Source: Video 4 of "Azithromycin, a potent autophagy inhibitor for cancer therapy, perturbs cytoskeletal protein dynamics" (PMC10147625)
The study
The authors ask how the macrolide antibiotic azithromycin (AZM) acts on autophagy, the lysosome-dependent breakdown of cell components, in cultured human cancer cells. They look for proteins that bind the drug and film fluorescently tagged structures in living cells with and without it.

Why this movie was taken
It is the drug-treated half of a pair; the other movie shows cells given only the solvent DMSO. A549 human lung cancer cells stably express LAMP1-EGFP, a fluorescent lysosomal membrane protein that marks lysosomes, shown here in greyscale. Filming by confocal microscopy began 4 h after adding 50 µM AZM, with one image every 2 s for about 200 s. There is a single panel, with a clock in minutes at top left (0.000 to 3.401 min) and a 10 µm scale bar at bottom left. The treatment is not printed in the frames; it comes from the caption and file order. Images repeat in the file (250 frames, about 100 distinct).

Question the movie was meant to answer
How do LAMP1-EGFP-labelled vesicles behave over about three minutes in cells treated with AZM, and how far and how fast, if at all, do they move?

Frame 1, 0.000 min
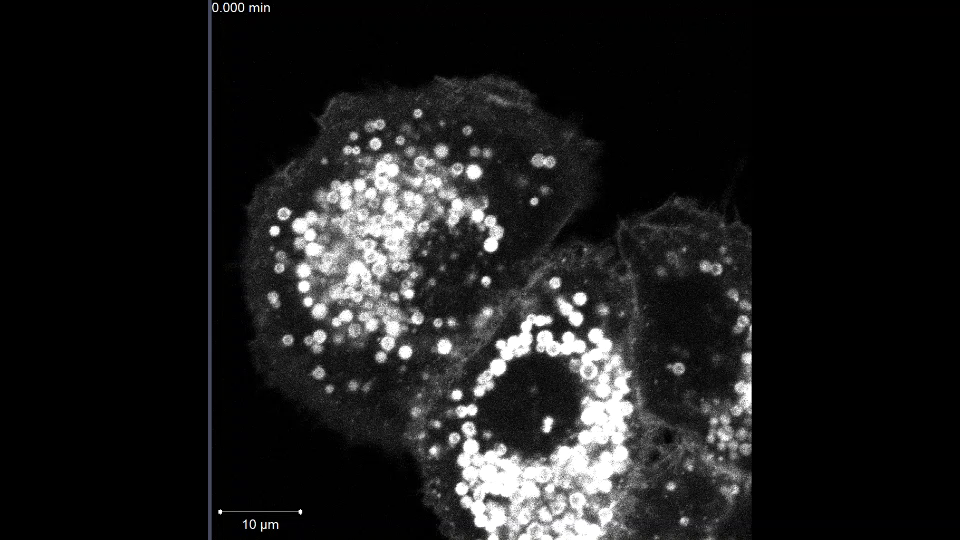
These A549 cells carry LAMP1-EGFP in the limiting membranes of their lysosomes and late endosomes. Such organelles normally shuttle along microtubules: kinesins, often recruited through Arl8, carry them outward, and dynein-dynactin carries them toward the centrosome, in bursts that can approach or exceed 1 µm/s, broken by pauses. This traffic helps lysosomes meet and fuse with autophagosomes, so the movie asks whether it persists after 4 h of AZM.

The lysosomes are already abundant and mostly round, many about 1–2 µm across, and several show a LAMP1 rim around a dimmer lumen, as expected of swollen vesicles. AZM is a weak base known to accumulate in acidic compartments, so osmotic swelling is a probable cause, although enlarged autolysosomes or fusion would look similar and the DMSO cells are needed for comparison. LAMP1 marks identity, not acidity or degradative activity.

In the two best-seen cells, most vesicles crowd around or beside the dark nucleus, with few toward the cell edge. Dynein-biased transport, weakened kinesin transport or simple crowding could each produce this. Faint LAMP1 also outlines the cell surface, and the cells remain spread. One frame cannot show motility; the isolated peripheral vesicles will be the clearest test.

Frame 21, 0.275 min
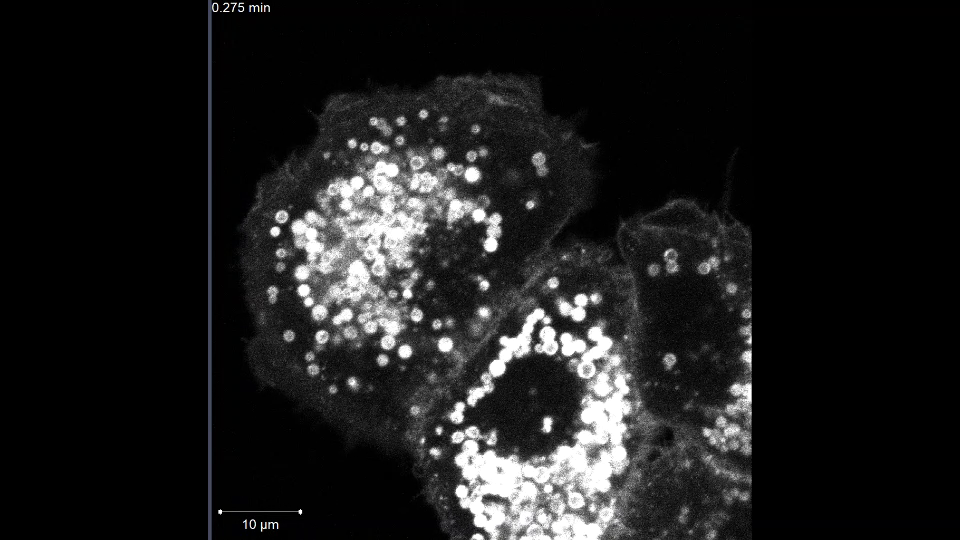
Over these 16 s the lysosomes are mostly held in place, with local rearrangements and only one short run. In the upper cell, large vesicles bordering the perinuclear mass and several isolated ones shift by only a fraction of a micrometre, which fits crowding, tethering or thermal jostling.

They are not frozen, though. In the right-hand cell, a lone vesicle covers about 1.5 µm in its first 4 s (roughly 0.4 µm/s, a motor-like speed), then stalls for the remaining 12 s; a much smaller vesicle clings to its side and travels with it. Near the upper cell's edge, one of two touching vesicles swings about 1.5 µm around its partner within the first 6 s, then stays; contact or a shared tether could link them. Beside the nucleus of the middle cell, vesicles regroup into a row, perhaps along a microtubule or squeezed by neighbours. Others sharpen or vanish, probably by changing focal depth.

So some motility persists, but whether AZM reduced it needs the DMSO cells.

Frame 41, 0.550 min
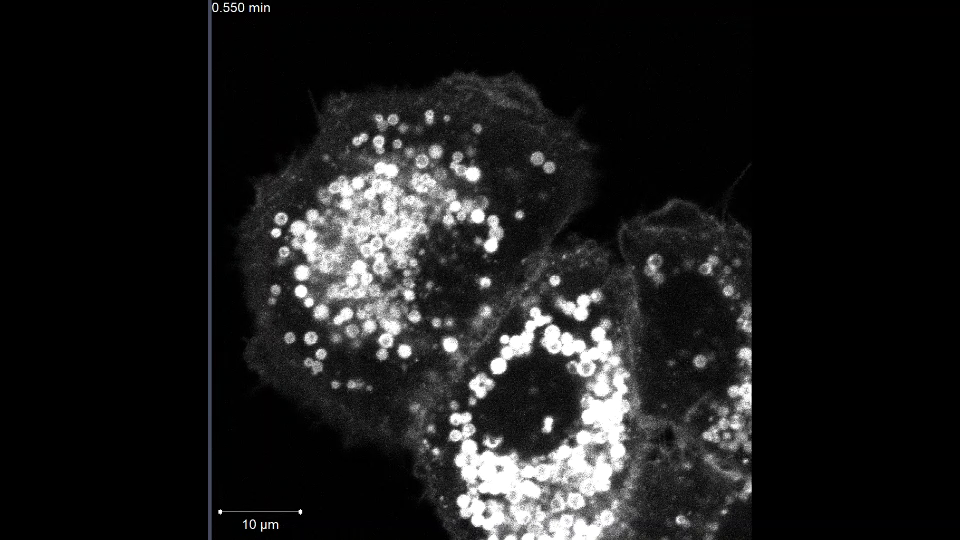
A minority of lysosomes still travel in a directed way 4 h into AZM. The lone vesicle in the right-hand cell reverses: having first moved one way and stalled, it now heads back past its starting point and covers about 3.7 µm in 16 s, moving fastest early (roughly 0.5 µm/s over a few seconds), slowing almost to a pause, then advancing again. The small vesicle that had clung to it is left behind, so the pull acts on this organelle rather than on the surrounding cytoplasm. Run, pause and reversal resemble microtubule transport by opposing motors, although neither microtubules nor the centrosome are labelled, so the polarity is unclear.

In the same cell, a cluster of three vesicles draws together and shifts about 2 µm. Near the upper cell's edge, the touching pair comes apart slightly, weakening the case for a firm tether, while a small neighbour moves about 2 µm toward the perinuclear mass.

Most lysosomes remain locally confined, however. Around the middle cell's nucleus they mainly exchange neighbours and form small clumps, consistent with crowding limiting travel.

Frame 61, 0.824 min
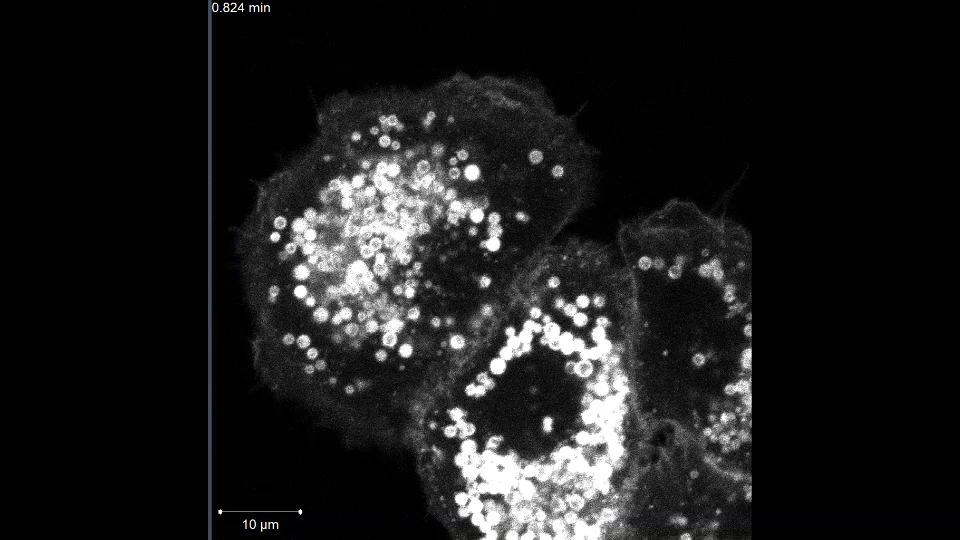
The lysosomes keep moving in short, reversible steps, and transport remains intermittent rather than uniformly lost. The right-hand cell's lone vesicle, which travelled 3.7 µm earlier, now wanders by no more than about 0.7 µm and ends within 0.3 µm of where it began, a pause typical of lysosomes between runs. In the same cell the three-vesicle cluster loosens and its members spread along the nuclear border, so their gathering was temporary contact rather than fusion.

Near the upper cell's edge, the formerly touching pair separates from about 2 to 3 µm. Most of the gap opens as a step within about 4 s, after which the outer vesicle creeps away. A brief motor pull would explain this, and it argues further against a firm tether. Nearby, a small faint vesicle appears to move about 3 µm inward until it abuts a lone lysosome; docking is possible, but fusion cannot be resolved.

In the middle cell a bright clump opens into distinct vesicles, while most perinuclear lysosomes remain packed, with displacements of roughly 1 µm or less.

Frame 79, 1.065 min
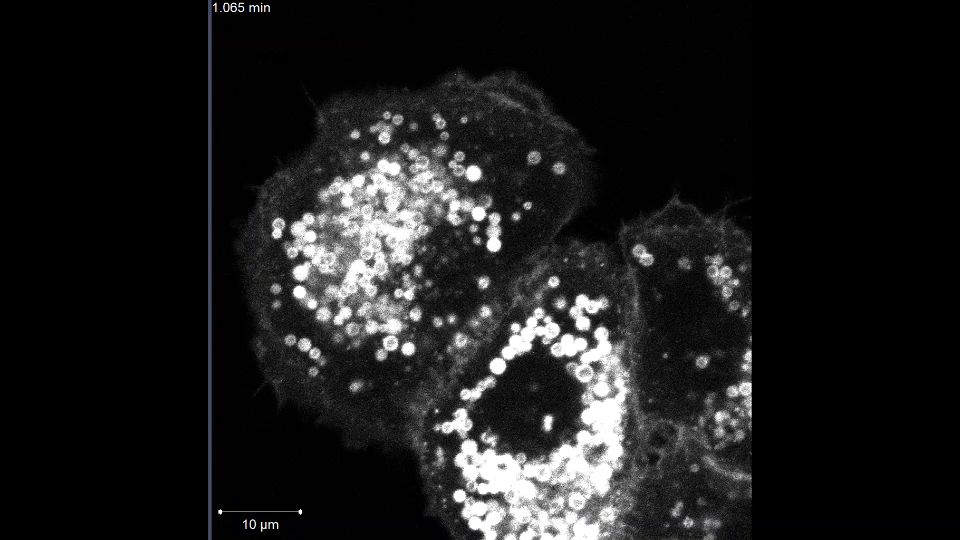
The lysosomes keep making and breaking contact with their neighbours, with no clear long run in these 14 s. In the upper cell, the small vesicle that had abutted a lone lysosome now parts from it. The two first change orientation while staying about 1 µm apart, then separate to about 2 µm, so the possible docking did not end in lasting fusion. Brief content exchange would be invisible with a membrane marker. The formerly touching pair near that cell's edge stays just over 3 µm apart, its separating step over.

In the right-hand cell, two vesicles close up and shift together by about 1.6 µm toward the cell edge, mostly in the last 6 s. This could be a weak motor pull or shared cytoplasmic flow. The lone vesicle there remains paused, drifting about 0.5 µm.

In the middle cell, lysosomes regroup into a clump above the nucleus and a short row beside it. Such local reshuffling fits crowding that permits encounters but restricts travel.

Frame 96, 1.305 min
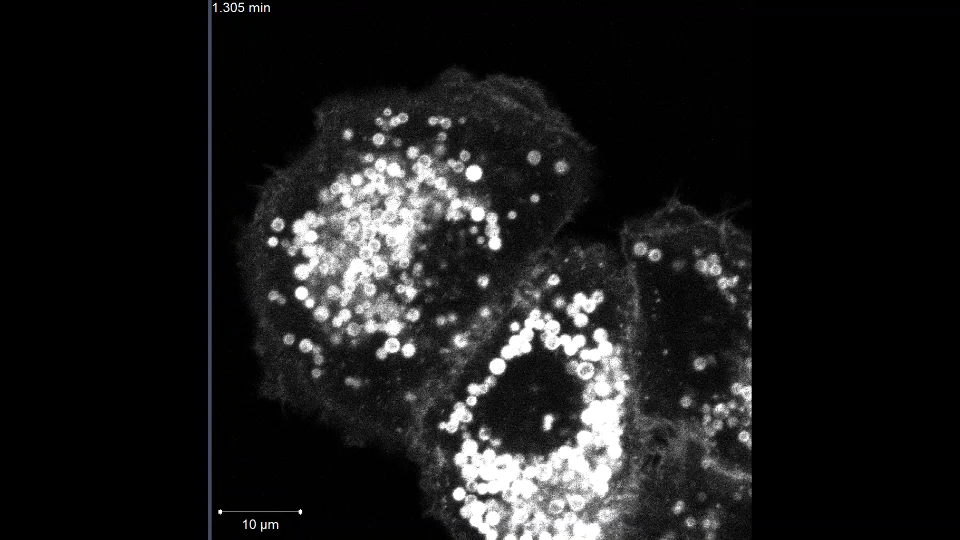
The lysosomes spend this interval mainly breaking contacts, again in short steps. In the right-hand cell, the two vesicles that had closed up and moved together part within about 6 s, from about 1.4 to 1.9 µm between centres, then hold, so that pairing was transient too. A touching pair at the far side of the upper cell opens steadily over about the last 10 s, from about 1.2 to 2.2 µm. Near that cell's opposite edge, the small vesicle that left its possible docking partner moves outward about 1.3 µm, mostly late, leaving a gap near 3.5 µm.

Brief motor engagement would explain these moves, though thermal motion within the cytoplasm could contribute. In the right-hand cell, lysosomes at the nuclear border also rearrange by 1–2 µm, and one emerges beside the lower cluster, perhaps from another focal plane. The lone vesicle remains paused, with a faint spot beside it. The middle cell's packed perinuclear lysosomes change little, consistent with crowding being more restrictive there.

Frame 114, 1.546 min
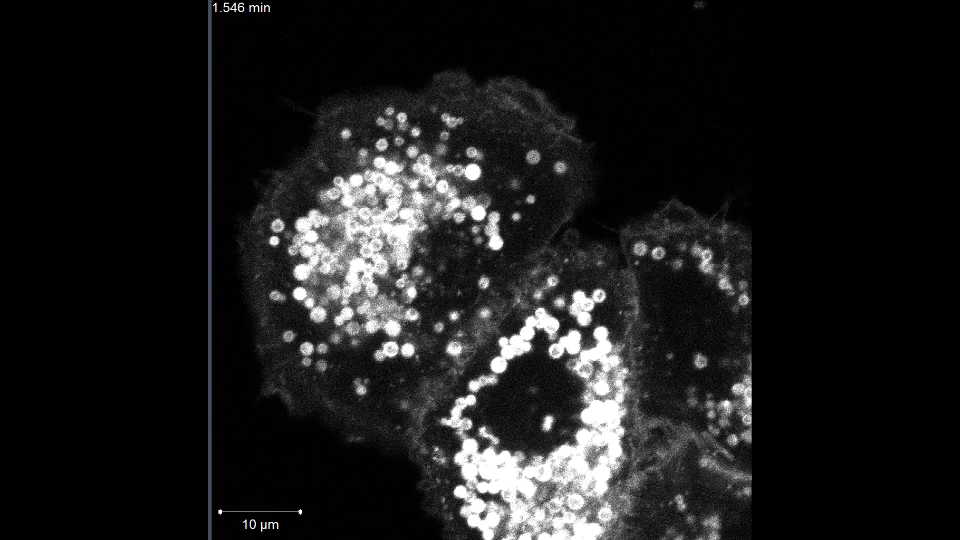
Most lysosomes again make short, reversible excursions, but one makes a directed move. Toward the top of the upper cell, a bright vesicle that had been touching a small group breaks away and travels about 2.6 µm toward the perinuclear mass in roughly 10 s, including about 1 µm in a single 2 s step (0.5 µm/s), before stopping. That speed and direction suggest a motor pull, perhaps by dynein, although the tracks are unlabelled. The vesicles it leaves draw closer together.

In the same cell, the small outer vesicle that moved outward earlier turns back by about 1.4 µm within about 4 s, then recoils partway; its gap to the former docking partner ends near 2.8 µm, down from 3.5. Such a reversal could reflect opposing motors, an elastic tether or thermal motion.

In the right-hand cell, the recently parted pair drifts to about 2.3 µm apart and vesicles spread along the nuclear border, but the lone vesicle stays paused. The middle cell's packed lysosomes mostly hold position. At its upper edge a faint 2 µm ring becomes visible, perhaps a macropinosome, bleb or membrane fold bearing surface LAMP1.

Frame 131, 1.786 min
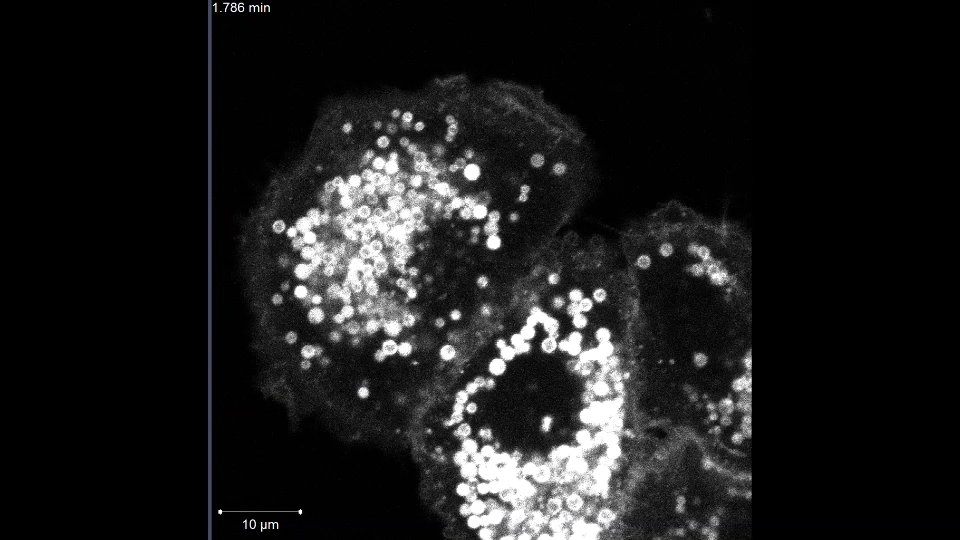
Lysosomes continue to trade partners through short, reversible steps, with no sustained run in these 14 s. In the right-hand cell, the previously parted pair closes to about 2 µm, then reopens to about 3.1 µm in the last 4 s. Vesicles strung along the nuclear border bunch up again, while the lone vesicle stays paused. In the upper cell, the pair near the edge drifts back from about 3.6 to 3 µm, so its earlier separation was partly reversible.

The small outer vesicle there becomes a doublet, with a companion emerging in the second half. A neighbour entering focus is as plausible as fission. In the lower cytoplasm, a bright body flanked by two small vesicles sharpens and brightens within about 6–8 s; one small vesicle is lost from view against it, the other stays at its side. Fusion of the lost one is possible, but this body has been dimming and brightening for tens of seconds, so movement through the focal plane explains the change at least as well.

Packed perinuclear vesicles mostly hold position. A second faint ring beside the first on the middle cell's edge favours blebs or membrane folds over a single macropinosome.

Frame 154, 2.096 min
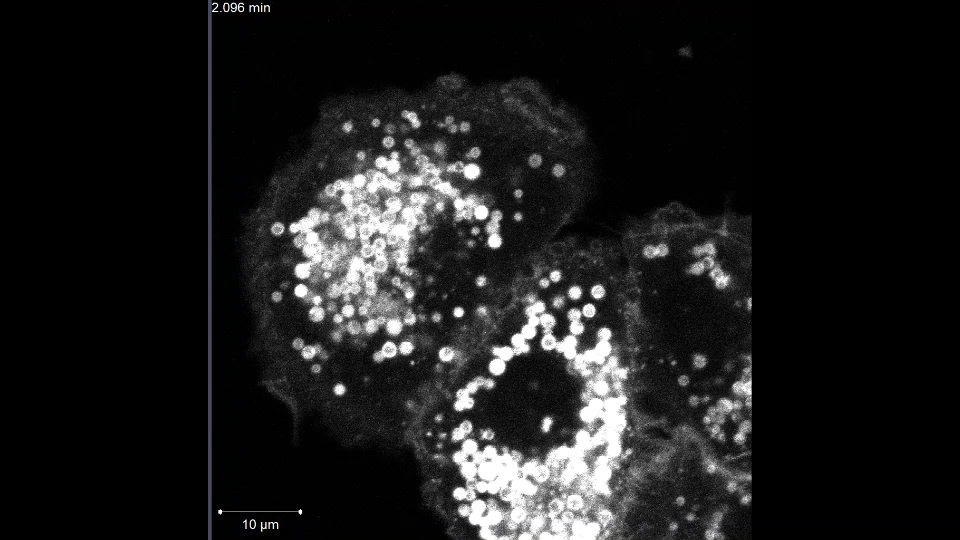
One lysosome makes the longest move of these 18 s, but along the cell margin rather than straight out. In the upper cell's lower cytoplasm, the bright vesicle travels about 3 µm sideways, holding first, then advancing in uneven steps for a net 0.16 µm/s and up to about 0.3 µm/s. It drifts a little nearer the cell edge while staying equally far from the centre of the perinuclear mass. Intermittent motor pulling is likely, although microtubules are unlabelled and the motor's polarity cannot be read. The small vesicle at its side detaches within a few seconds and is left behind, so that contact was not fusion.

In the middle cell, a small vesicle comes into view above the row capping the nucleus and creeps about 0.6 µm toward a lone lysosome, sharpening as it goes, so it probably rose into the focal plane more than it travelled.

Contacts elsewhere stay reversible. The right-hand cell's pair closes from about 3.2 to 1.5 µm and touches, while its lone vesicle remains paused. The upper cell's doublet becomes single within about 6 s, so its companion probably just crossed the focal plane. Packed perinuclear lysosomes mostly stay put.

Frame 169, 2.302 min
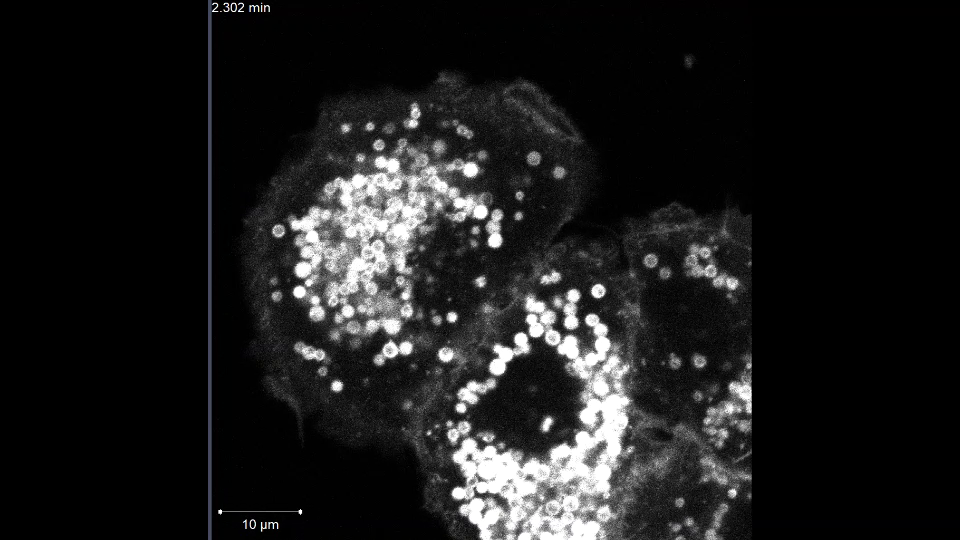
One vesicle in the right-hand cell makes a clear motor-like run while most lysosomes remain confined, so transport at 4 h of AZM is still run-and-pause. A vesicle that comes into view near the lower cluster travels about 2.5 µm in 4 s (0.6 µm/s), slows over the next 2 s and then stops. It passes the paused lone vesicle at a distance of about 3 µm and halts beside a much smaller vesicle. The lone vesicle does not move, which argues against cytoplasmic flow and for a motor acting on that one organelle. In monkey kidney cells, tracked lysosomes ran at a similar median speed of about 0.6 µm/s whether normal or osmotically swollen (PMC3908945), so swelling need not prevent such runs.

In the same cell, the touching pair pivots around its contact within the first few seconds, then opens to about 2.3 µm, so again no fusion. The clump beside it loosens into separate rimmed vesicles.

In the upper cell, the bright vesicle in the lower cytoplasm stops travelling and shifts only about 0.5 µm. In the middle cell, one vesicle closes about 1.3 µm onto the row beside the nucleus, while the packed perinuclear mass mostly holds, consistent with crowding.

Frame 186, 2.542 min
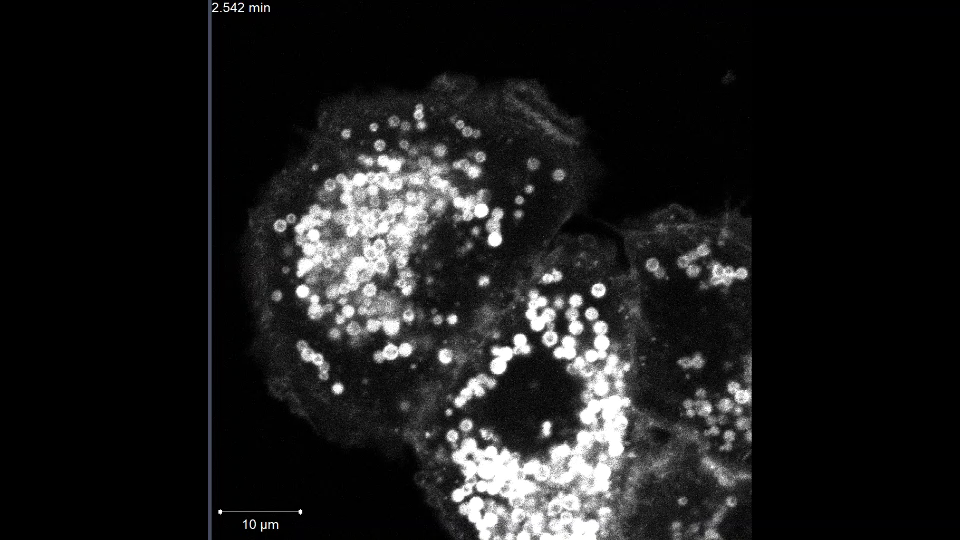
The lysosomes mostly trade contacts again, with short approaches rather than long runs. In the right-hand cell, the vesicle that had run and stopped about 3 µm from the paused lone vesicle resumes after a brief hold, closes about 1.6 µm in roughly 6 s (about 0.25 µm/s), and stays touching it. The lone vesicle barely shifts, so one motor-pulled organelle still fits better than cytoplasmic flow. No fusion is visible. The pair at the top of that cell opens to about 3.4 µm, then closes to near contact, mostly in the last 4 s. The nearby string bunches up as the lower perinuclear cluster loosens into separate vesicles, its near side spreading by about 2 µm, so crowded lysosomes can still redistribute locally.

In the upper cell, several vesicles line up in a short chain in the lower cytoplasm, perhaps on a shared microtubule. The bright vesicle nearby, which had travelled along the margin, holds still. Small vesicles newly visible near its margins may only reflect a focal shift, since a thin protrusion at its edge vanishes and the dark gap between cells widens. The middle cell's packed mass changes little.

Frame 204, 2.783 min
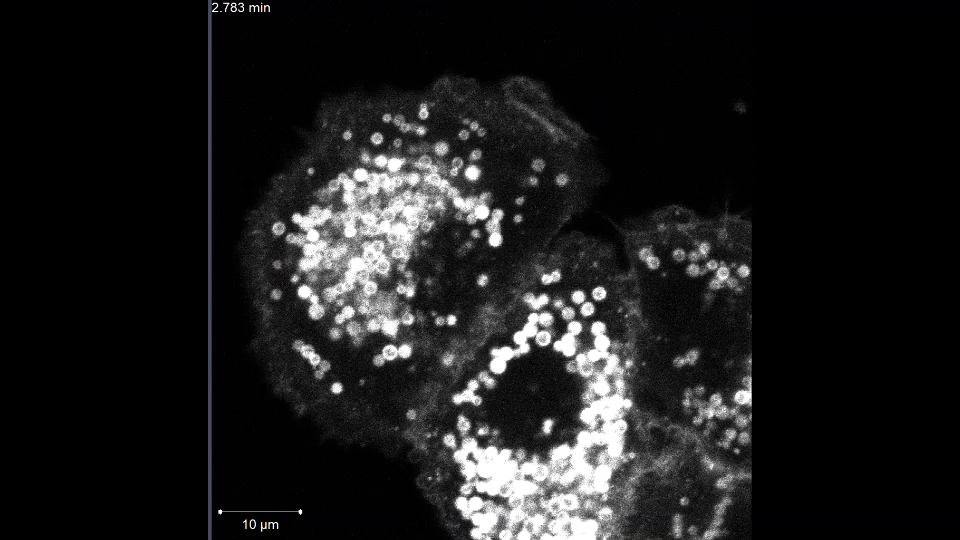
Two lysosomes in the right-hand cell keep in contact throughout this interval, the most durable pairing near the lone vesicle so far. The lone vesicle and the vesicle that reached it pivot against each other with their centres about 1.3–1.8 µm apart, and the lone vesicle drifts about 1 µm, so it is not anchored. A much smaller vesicle clings to the partner's far side for part of the time. The rims stay distinguishable, so tethering or adhesion fits better than full fusion; brief content exchange would be invisible with a membrane marker.

In the same cell, the nearby string loosens. At the far side of the upper cell, small lysosomes string out from the perinuclear mass to a lone peripheral one, forming a bridge that lasts about 8–10 s before it breaks; they may have shared a microtubule, and their withdrawal shows the contact was reversible. Near that cell's opposite edge, a small vesicle closes from about 3.2 to 2.1 µm on a larger one.

The middle cell's lysosomes capping the nucleus line up in a short chain, while its packed mass mostly holds position.

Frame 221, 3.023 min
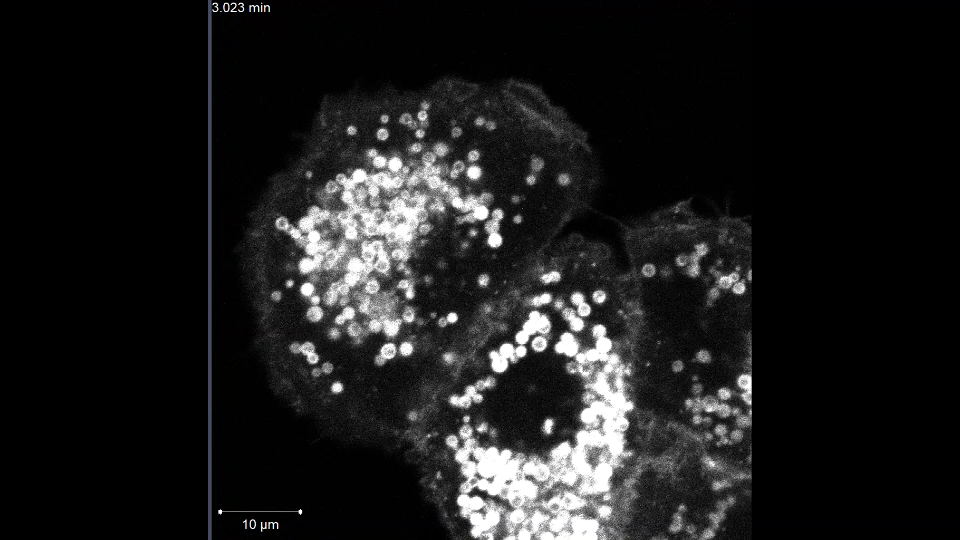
The lysosomes again break contacts. In the right-hand cell, the lone vesicle and the partner that had stayed in contact with it separate from about 2 to 3.5 µm over roughly 6 s, then hold. The long-paused vesicle supplies most of the net movement, creeping about 1.3 µm over the interval, while its neighbour swings away briefly and rebounds. The slow creep could be a weak motor pull or drift. Both leave as separate rimmed vesicles, so the long contact did not end in fusion.

At the top of the same cell, a touching pair pivots around its contact, then parts to about 2.4 µm within about 2 s. Only one bright member remains at the end, with a faint spot beside it, so its partner probably left the focal plane.

In the upper cell, the lower chain loosens and small vesicles near the upper edge spread out, while the bright vesicle near the margin stays paused. The middle cell's packed mass mostly holds, still consistent with crowding.

